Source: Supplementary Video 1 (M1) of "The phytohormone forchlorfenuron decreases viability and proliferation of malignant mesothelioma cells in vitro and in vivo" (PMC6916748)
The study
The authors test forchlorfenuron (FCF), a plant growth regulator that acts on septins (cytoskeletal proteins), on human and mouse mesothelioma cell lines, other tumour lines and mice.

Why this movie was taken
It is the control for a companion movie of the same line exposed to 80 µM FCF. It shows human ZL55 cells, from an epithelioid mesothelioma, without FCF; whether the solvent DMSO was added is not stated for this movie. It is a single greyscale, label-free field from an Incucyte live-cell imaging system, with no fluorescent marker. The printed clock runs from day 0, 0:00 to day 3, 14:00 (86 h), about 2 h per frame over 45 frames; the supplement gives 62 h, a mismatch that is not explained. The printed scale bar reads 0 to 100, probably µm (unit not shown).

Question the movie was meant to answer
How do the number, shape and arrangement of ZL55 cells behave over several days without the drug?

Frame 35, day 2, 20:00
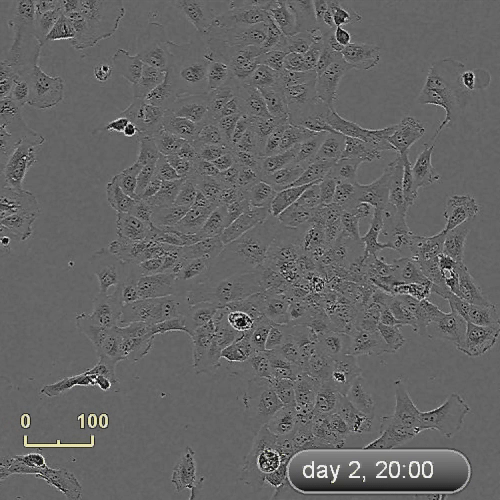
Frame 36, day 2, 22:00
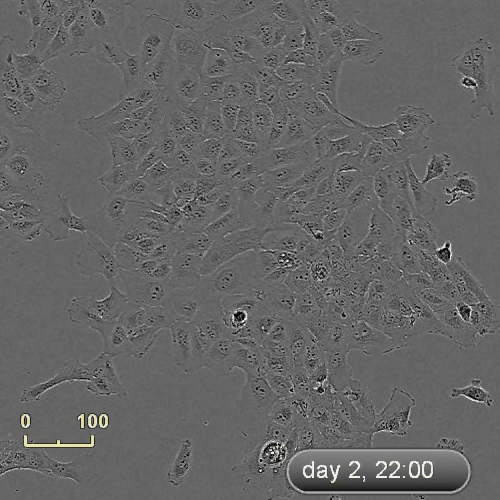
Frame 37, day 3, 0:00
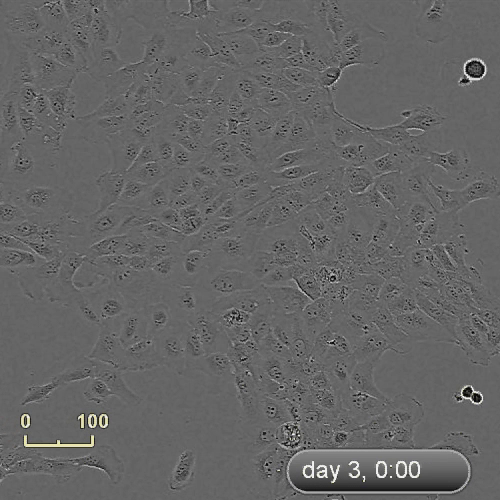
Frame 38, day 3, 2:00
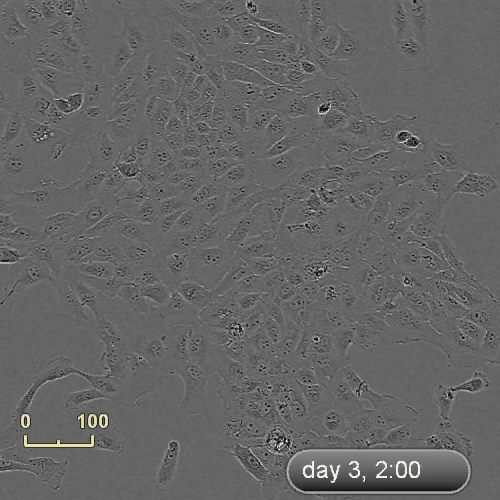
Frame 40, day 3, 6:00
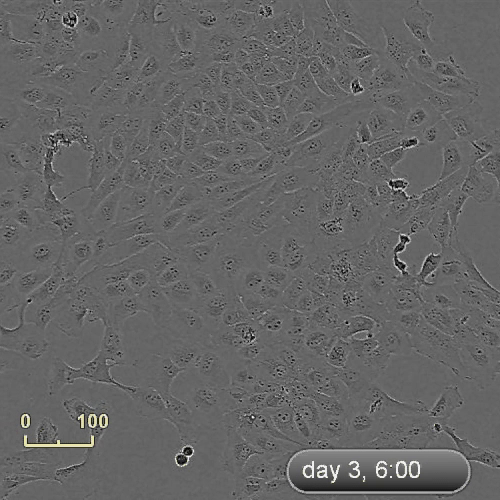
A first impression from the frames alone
One unit may go from sphere to ringed body to flat granular patch and back to a vesicle-filled sphere over about 24 h. The notes describe these stages separately. In sequence they could be one object: sphere with retraction fibres (14:00), concentric rings in a flat cell (18:00), vesicle-filled body (20:00), dense core (22:00), low granular patch (day 3, 0:00 to 10:00), raised body (12:00), sphere (14:00). If so, the vesicle-filled state is reversible or recurrent, which does not suit simple apoptosis. An internalised cell that is partly degraded and then expelled, or a host that vacuolates repeatedly, would fit. The link across the large field shift at day 2, 20:00 and the position around day 3, 8:00 are the weak points.

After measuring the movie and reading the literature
Vesicle-filled cell stages seen, one-cell cycle unproven
In untreated mesothelioma cells a bright body gives way to a flat granular patch and a vesicle-filled sphere later appears close by, but the movie does not show that they are one cell, because a granular clump remains beside the new sphere and a jump in position and contrast falls at a deciding step.

Untreated ZL55 cells show bright vesicle-filled spheres and low granular patches. Does one unit pass from one state to the other and back? The decisive tests, a nuclear label and shorter intervals, cannot be run here, and the one test that could be added went against a single unit.

The stages are there: a sphere (f32), a textured body (f33), a ringed body in a flat cell (f34), a bright body with a dark core (f35-36), a granular patch (f37-42), a vesicle-filled body (f43) and a haloed sphere (f44).

Continuity varies. At the field jump the ringed body falls about 6 px from the bright body, although a neighbouring sphere vanishes there, so a swap is possible. From f36 to f40 the patch is the only such unit near. Before that, f32-33 has a nearer alternative source. Afterwards the unit departs from its neighbours by about 17, 13 and 24 px. Those steps alone do not break the link, since other spheres move 7-28 px per frame.

The persistent clump speaks more clearly. The patch has a local SD of 29.2 in f42; a clump beside the new body has 23.0 in f43 and 27.3 in f44, against a 97th percentile of 20.6 for random discs in f44. In f44 it lies 15 px from the old patch and the sphere lies about 41 px away. The finder's refuting condition, patch and sphere being different cells, is therefore favoured but not shown.

Image contrast changed in both wells at f35 and f37, just where the unit brightens and flattens. Another sphere kept its halo at f36-37, so the flattening is real but overstated.

Among five followed units, none has a full cycle with every link secured. One goes from a flat cell to a vesicle sphere in 4 h (f40-42), one from sphere to patch (f26-28), and one loses its sphere by f39 without return. The one other movie, drug-treated, shows no clear cycle by eye.

I favour a body collapsing to a residue, with a second vesicle-filled cell rounding up beside it. Engulfment and digestion would fit the rings and dark core, but are untested. Entotic digestion in adherent epithelial cells is known, as are escape of inner cells and reversible giant vacuoles under detachment. The source paper does not describe these cells; Supplementary Figure 5 shows granular clumps and a vesicle-bearing flat cell in ZL55 controls without comment.

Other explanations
1. One unit through the whole chain f32-44 (finder). For: 6 px residual at f34-35, unique patch f36-40, sphere steps of 7-28 px. Against: nearer source at f32-33, possible swap at f34-35, persistent clump. About 0.12; for f35-44 only, about 0.3.
2. Host and contents: a host keeps the residue and itself rounds, leaving part of the clump outside. For: weaker clump in f43. Against: clump near full texture in f44. Included in the 0.3 above.
3. Mitotic rounding of a debris-loaded cell at f44. For: halo and round shape. Against: the movie ends; other vesicle spheres last about 4 frames or more (f21-26, f29-31, f35-38). About 0.1.
4. Contrast or refocus change alone. For: SD changes in both wells at f35 and f37. Against: another sphere keeps its halo. Under 0.1 as sole cause.
5. Reversible vacuolation (macropinocytic or giant vacuole). For: large clear vacuoles and crescents at f22, f24, f29, f32. Against: no inducer or tracer here. Under 0.1.

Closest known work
Nearest opened: PMC5505699 (passages): entosis among adherent human epithelial cells, most inner cells dying in the vacuole of a live host, corpse shrinking over hours. Same: possible digestion of a body within an adherent sheet. Different: labelled cells, proven cell-in-cell, not mesothelioma, no return to a vesicle-filled sphere in the passages read.
PMC9102690 (opened, passages): review; inner cells can survive 12 h or longer, then are digested or escape (12-18% released).
PMC7563411 (opened, passages): review; escape from hosts, BxPC3 under strong adhesion.
PMC11542918 (opened, passages): giant vacuole in detached cells with disrupted actin, lost on reattachment; same direction rounded-vacuolated to flat, but needs those stresses.
PMC4631112 (opened, passages): cell internalisation in canine pleural mesothelioma, fixed samples.
PMC6764980 and PMC6695441: abstracts only, not opened (macropinocytosis in pleural mesothelioma; non-professional phagocytosis).
Left as new: only an unproven recurrence of the vesicle-filled state in one unlabelled ZL55 unit. No paper on this was found in titles and abstracts searched.

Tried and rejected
Patch-by-patch template registration at 34->35 gave inconsistent vectors, so the whole-field shift was used; scale 0.9 and 1.1 gave lower correlation. Neighbour-flow matches at 37->38 and 41->42 had no clear peak (0.19/0.19; 0.21/0.19) and are not used; the duplicate-frame control matched at 0.9995. The f35 lower sphere (268,460) as the f34 vesicle sphere was dropped: about 87 px from that sphere's predicted place, about 14 px from a granular cell's. A second full cycle was sought in that lower unit: its sphere is gone by f39, leaving small granules, no return to f41. My first statement that most of the f42 patch may have gone into the body was weakened by a check.

